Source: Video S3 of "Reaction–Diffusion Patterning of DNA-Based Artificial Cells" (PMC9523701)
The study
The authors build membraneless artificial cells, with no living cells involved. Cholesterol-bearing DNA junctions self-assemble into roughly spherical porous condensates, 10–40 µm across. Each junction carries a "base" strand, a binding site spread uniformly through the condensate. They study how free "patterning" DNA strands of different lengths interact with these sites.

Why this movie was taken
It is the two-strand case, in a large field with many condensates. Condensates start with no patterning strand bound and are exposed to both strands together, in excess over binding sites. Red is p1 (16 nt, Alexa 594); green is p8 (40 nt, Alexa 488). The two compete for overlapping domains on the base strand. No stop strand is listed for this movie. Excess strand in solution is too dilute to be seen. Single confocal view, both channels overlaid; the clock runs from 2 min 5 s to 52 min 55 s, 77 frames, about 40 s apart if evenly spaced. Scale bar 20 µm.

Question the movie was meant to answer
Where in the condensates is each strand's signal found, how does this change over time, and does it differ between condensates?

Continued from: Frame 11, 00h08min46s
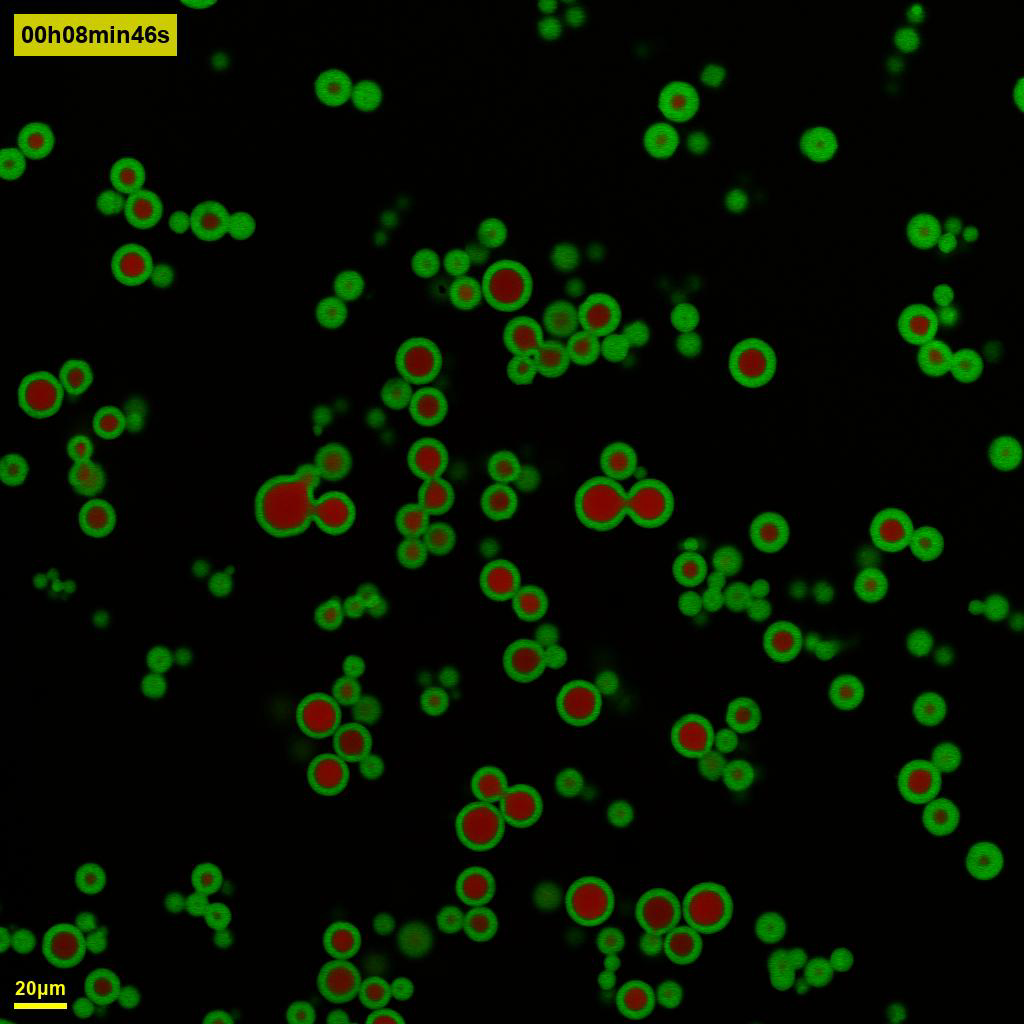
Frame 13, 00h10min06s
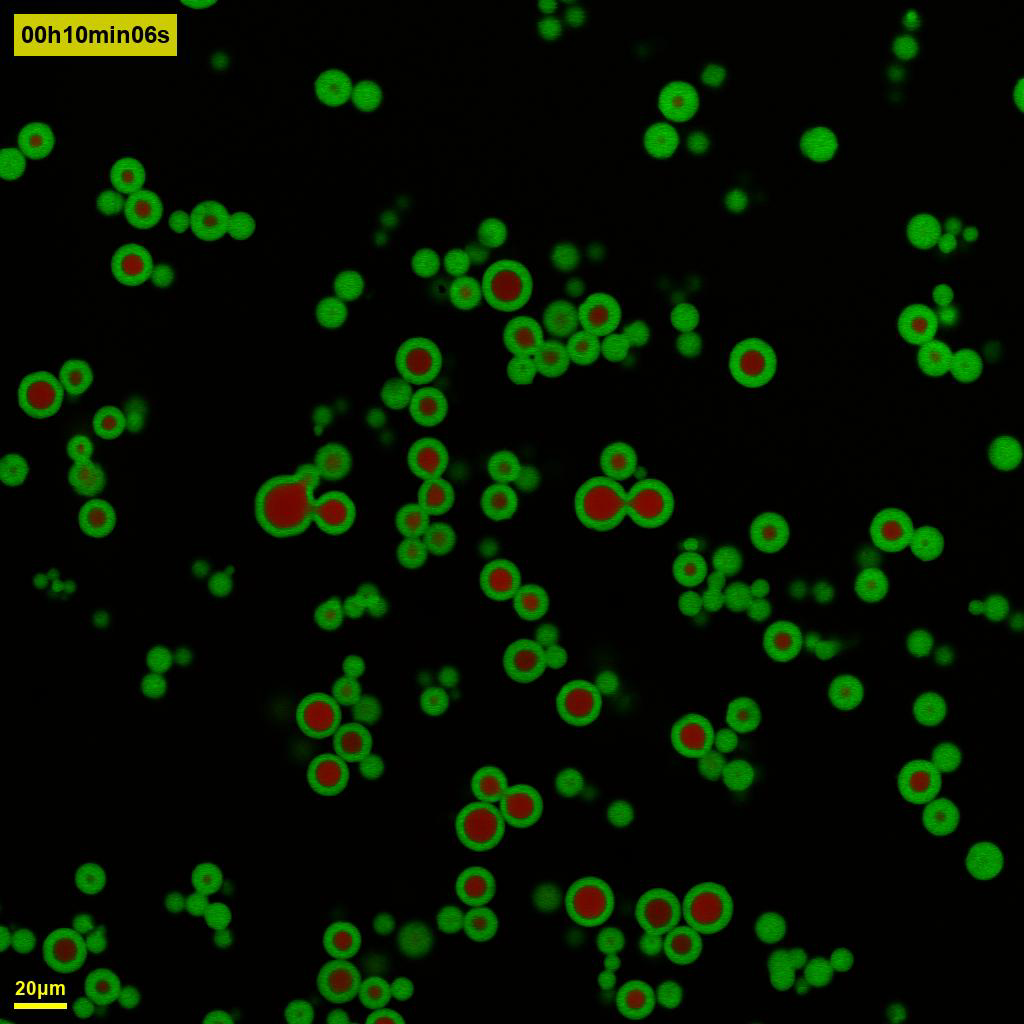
P8 continues to replace p1 through inward exchange, and the smallest and best-exposed condensates are completing the switch. At the upper and right edges of the field, several that kept a faint p1 centre 80 s ago are now uniformly p8, with no lasting p1 compartment at their centres. Without a stop strand, the layered state therefore looks transient, set by how far exchange has progressed.

In mid-sized condensates, p1 cores shrink to small, dim spots as the blurred boundary converges. Large ones lose only a thin outer layer of core, yet their centres still show little p8. This suggests that p8 is captured at the front, probably because exchange is fast compared with its passage through the pores.

In the fused pair, p1 still spans the neck as a fine thread, while the rounded cores retreat into each lobe. The vertical chain's cores likewise remain teardrop-shaped, pointing toward the shared neck, where little exposed surface supplies p8.

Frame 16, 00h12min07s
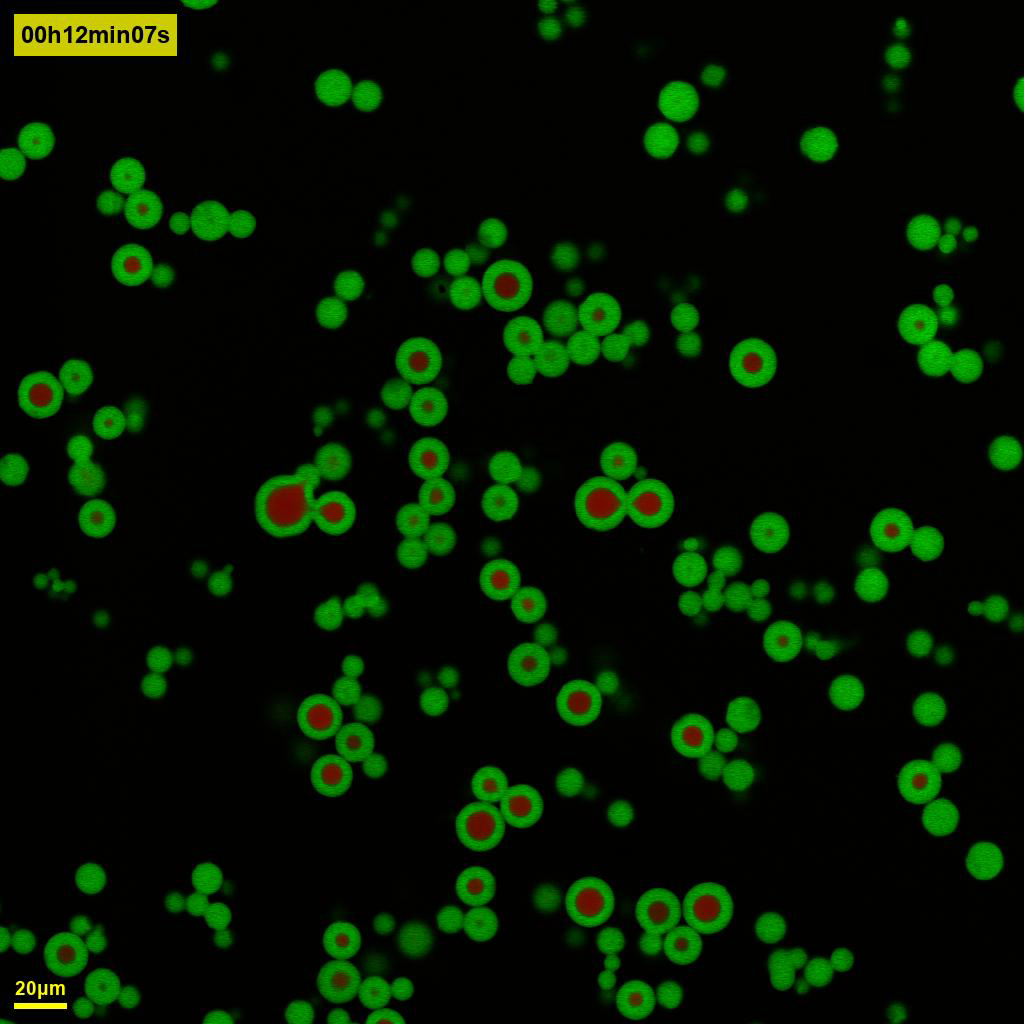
P8 is now finishing the exchange in mid-sized condensates, whose last p1 sites are overtaken as the front converges. Several that kept a p1 centre two minutes ago, including the larger one of the upper-right group and one in the upper-left row, now look almost or wholly p8. Large condensates are still mid-course. The core of the isolated one right of centre shrinks to about 7 µm across, while the biggest condensate, left of centre, keeps one more than twice as wide. Both lose about 1 µm of core radius in these two minutes, so a similar advance simply takes a larger share of the smaller core.

Size does not explain everything. Some crowded central condensates of similar diameter still hold p1 spots where well-exposed ones have none, so the early supply lag persists as a delay in completion. Its cause remains open between depletion by neighbours and a gradient across the field.

In the fused pair, p8 closes across the neck. The p1 thread thins and disappears within about the first 80 s, leaving two cores with tips facing each other. One shared p1 domain has become two without the condensates separating, because p8 entering from both sides of the neck has the shortest way to go there.

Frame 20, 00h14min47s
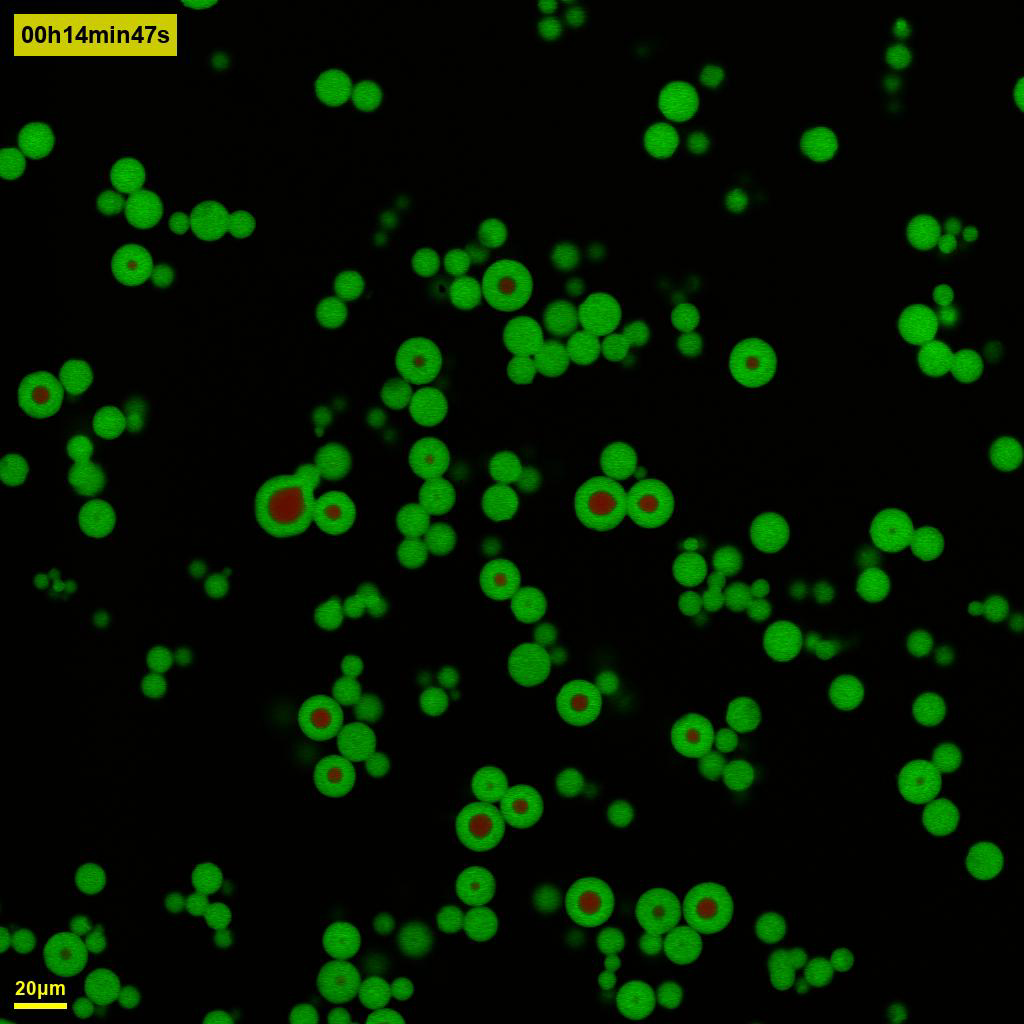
P8 now widens the barrier it has built across the fused pair's neck, so the two p1 cores retreat from each other into their own lobes. The right core is nearly round, while the left keeps only a blunt point toward the neck, since exchange from both sides has caught up where exposed surface was lacking. The biggest condensate's core still has a corner facing its small attached partner, probably for the same reason.

Elsewhere, p8 completes exchange in many mid-sized condensates, including crowded central ones, so the supply lag only postponed conversion. Their last p1 spots dim as they shrink, then vanish. Surviving large cores lose similar thickness, roughly 1.2–1.6 µm of radius, so the biggest condensate keeps a broad core while the isolated one right of centre has only a small patch. That is about half a micrometre per minute, close to the pace of the preceding minutes, so the front has not slowed as it would if its path alone were lengthening. The shrinking shell of sites it must convert probably compensates.

No converted condensate regains visible p1, consistent with p8 holding its sites more stably and p1 released into excess solution competing poorly for them.

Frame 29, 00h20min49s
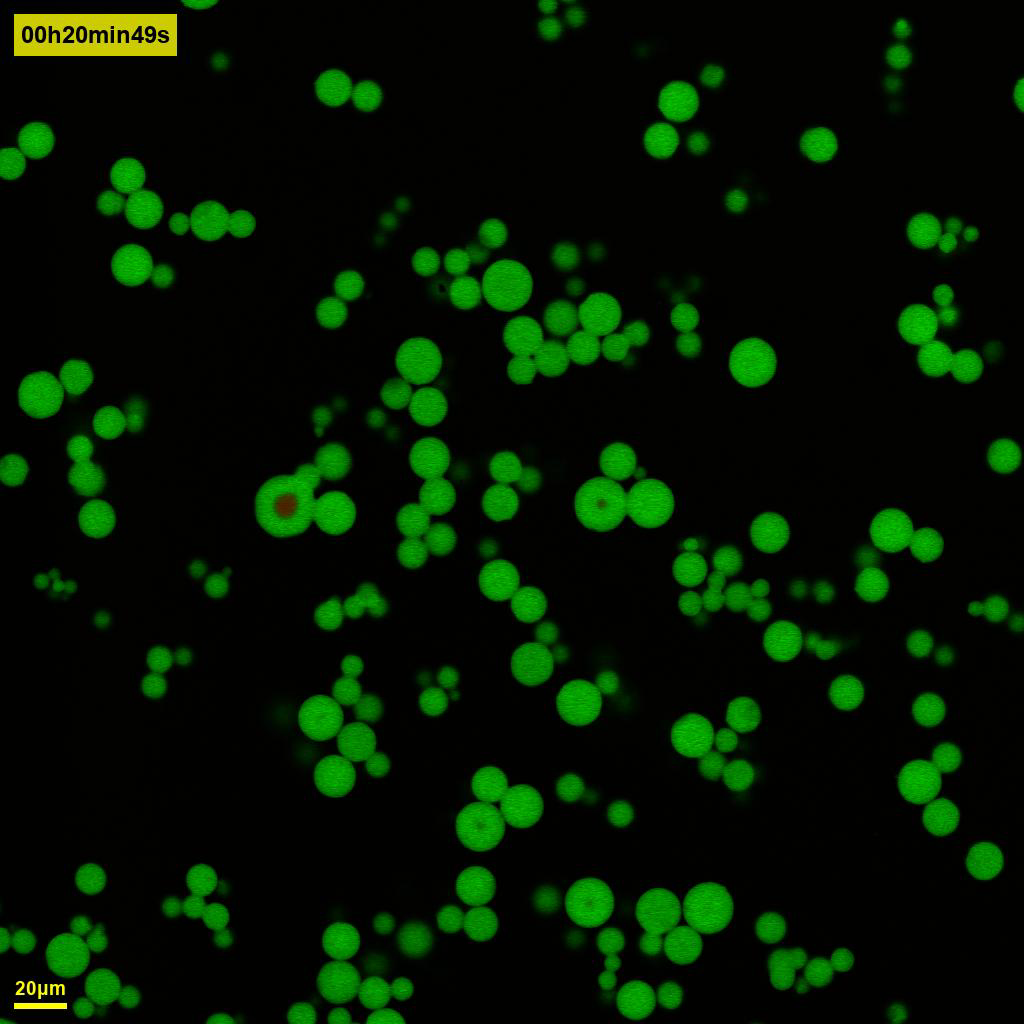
P8 is now completing the exchange almost everywhere, and p1 survives visibly only where the front had farthest to travel. Cores vanish in order of their remaining size: the small spots go first, including that of the isolated condensate right of centre, and broader ones follow over the next few minutes. The right lobe of the fused pair loses its core while the left keeps a small dim spot, so joined condensates now finish independently, each on its own radius.

The biggest condensate, left of centre, keeps the only substantial core. It has shrunk from about 13 to 8 µm across and lost its corner toward the attached partner, probably because p8 arriving from all sides evens out the front. Its p1 signal is also about a quarter weaker and p8 has begun to rise at its centre, so exchange has begun throughout the core.

Converted condensates carry nearly flat p8 signal from rim to centre, as expected if p8 takes over the evenly distributed base strands. Differences between condensates are therefore disappearing: size largely set the timing, not the end state.

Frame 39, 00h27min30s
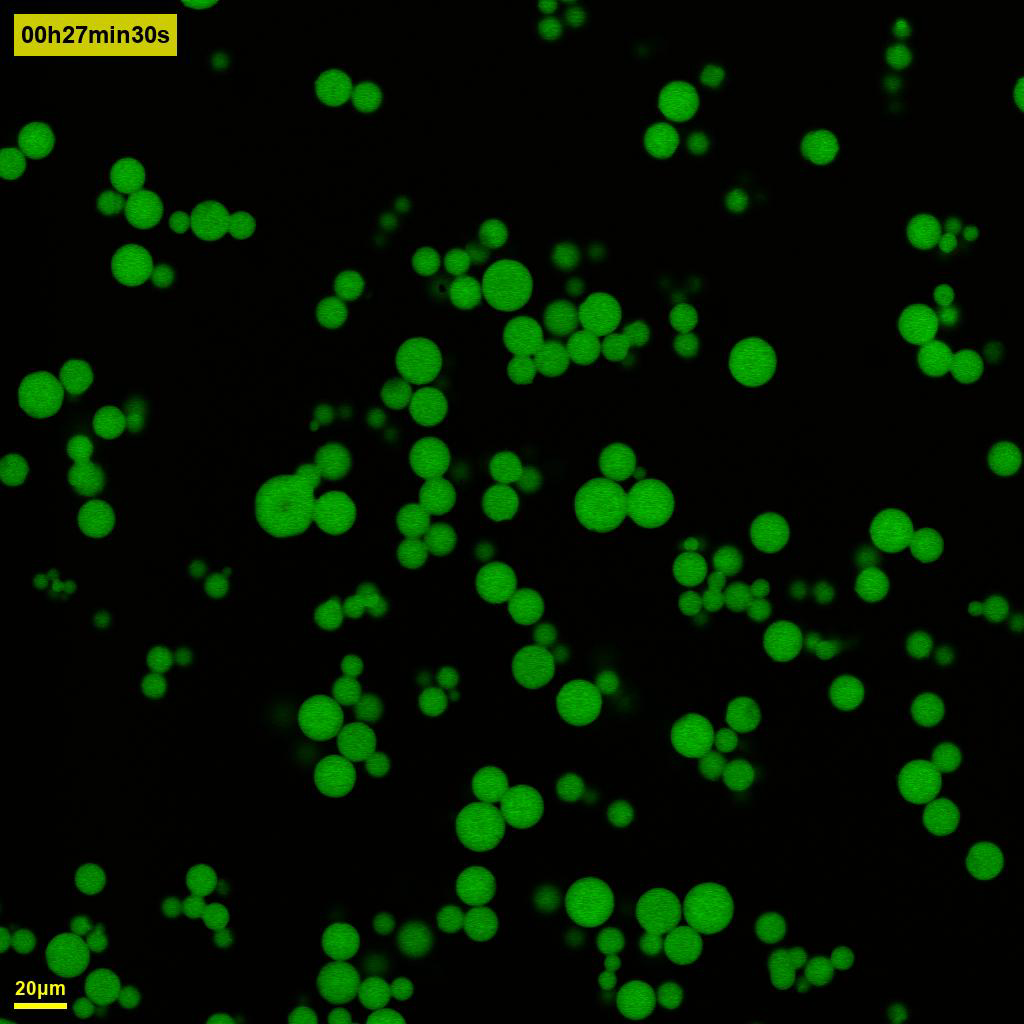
P8 has now finished displacing p1 to the limit of what the overlay shows, even where its path was longest. The left lobe of the fused pair loses its last p1 spot within the first two minutes. The biggest condensate, left of centre, takes nearly the whole interval: its core, about 8 µm across at the start, both shrinks and dims until only a faint dull centre remains. That centre carries about a tenth less p8 signal than its surroundings and almost no visible p1, so a few sites are probably still exchanging.

The gradual dimming supports a broad exchange zone that overlaps itself once the core becomes small. Larger condensates finish later but reach the same state, so without a stop strand the p1 compartment was a passing stage of reaction and diffusion, not a stable structure. In the same study's three-strand movie with a stop strand, by contrast, the layers persist for nearly nine hours. The condensates keep their size and contacts, so the strand swap leaves the junction network visibly intact, consistent with the cholesterols, rather than the patterning strands, holding it together.

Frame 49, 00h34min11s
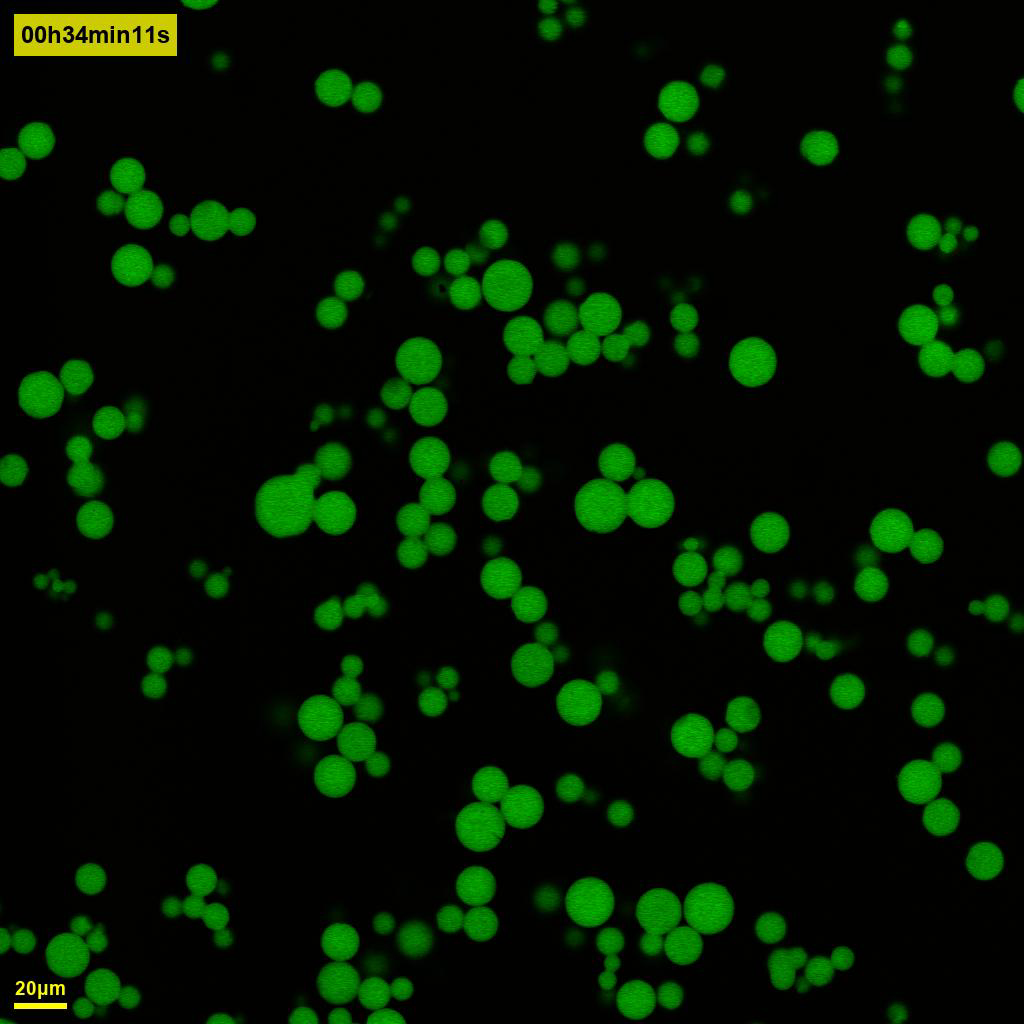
P8 has now completed the takeover in the last condensate to hold out. Within about the first two minutes, the faint dull centre of the biggest one, left of centre, fills with p8 and becomes indistinguishable from its surroundings. Because the dimness disappears, it was not a permanent defect or an optical effect of depth, which supports the earlier reading that a few central sites were still exchanging.

Everywhere else the system has reached a plateau: p8 stays flat from rim to centre, and no p1 compartment returns. With p8 in excess, the base strands are probably close to saturated, although weak residual p1 could go unseen in the overlay.

The junction network now shows its first visible defect. From about 29 min 30 s, a faint dark slit runs in from the surface of the lower condensate in the three-member group below the centre of the field, and it stays. It is probably a crack, though a slight rotation could have brought an existing one into the confocal plane. The fused pair keeps its neck instead of rounding into one sphere, although p8 now runs evenly through it. Together these suggest a network that relaxes very slowly, if at all, while strands move through its pores.

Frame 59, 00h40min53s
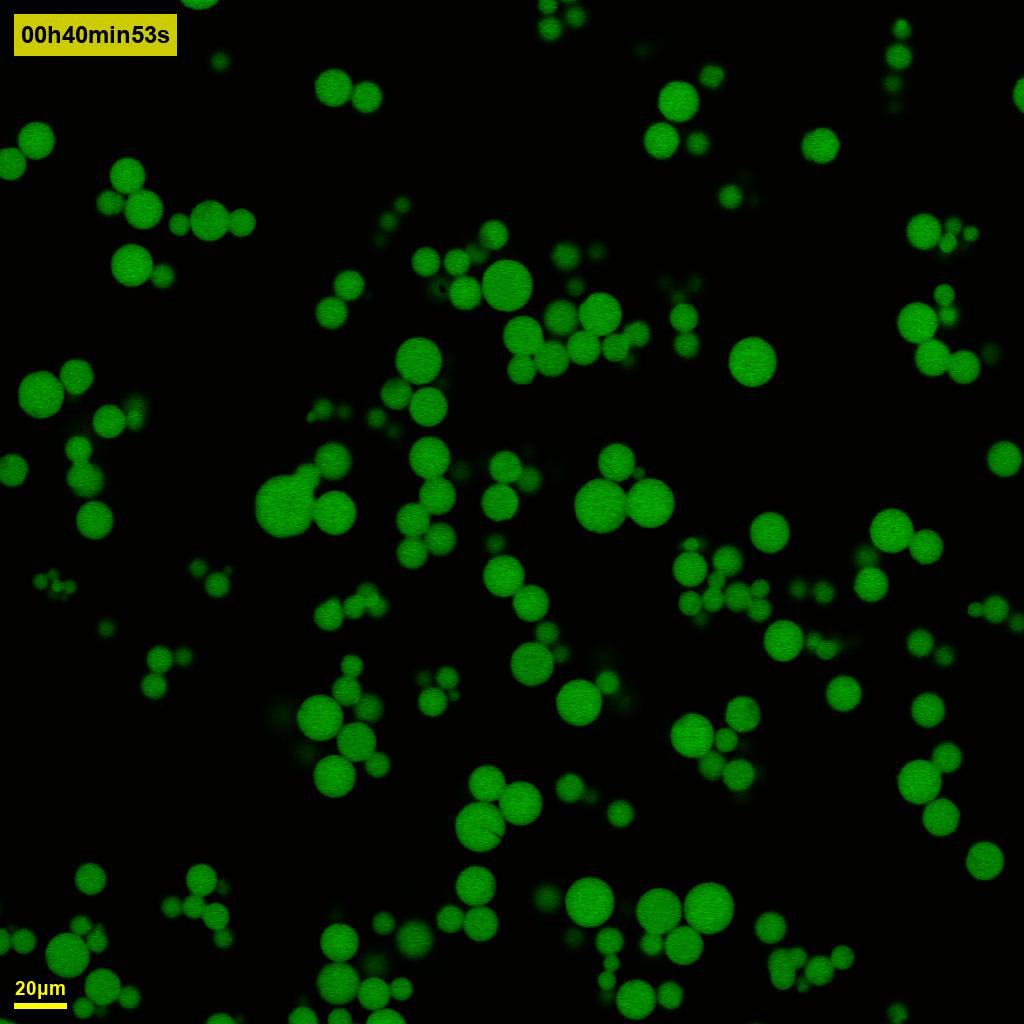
The strand contest stays at its endpoint: p8 holds the base strands evenly from rim to centre in condensates of every size, and no p1 signal returns. The p8 signal fades by about 4% in these seven minutes without changing its distribution, which is more like slow photobleaching than strand loss. A slow p1 recovery therefore looks unlikely, and p8 binding seems effectively irreversible on this timescale with p8 in excess, as expected when the incoming strand gains base pairs (PMC12562861). Swapping of one p8 for another would be invisible.

The clear changes are mechanical. Some loosely held condensates drift by a micrometre or two, still as intact units. In the three-member group below the centre of the field, the slit in the lower condensate becomes darker and longer and now clearly cuts in from the edge. Its two partners shift slightly late in the interval, but the slit was there before they moved, so that strain could have helped to open it without having started it. A crack that stays open fits a gel-like solid better than a freely flowing liquid, as does the unrounded neck of the fused pair.

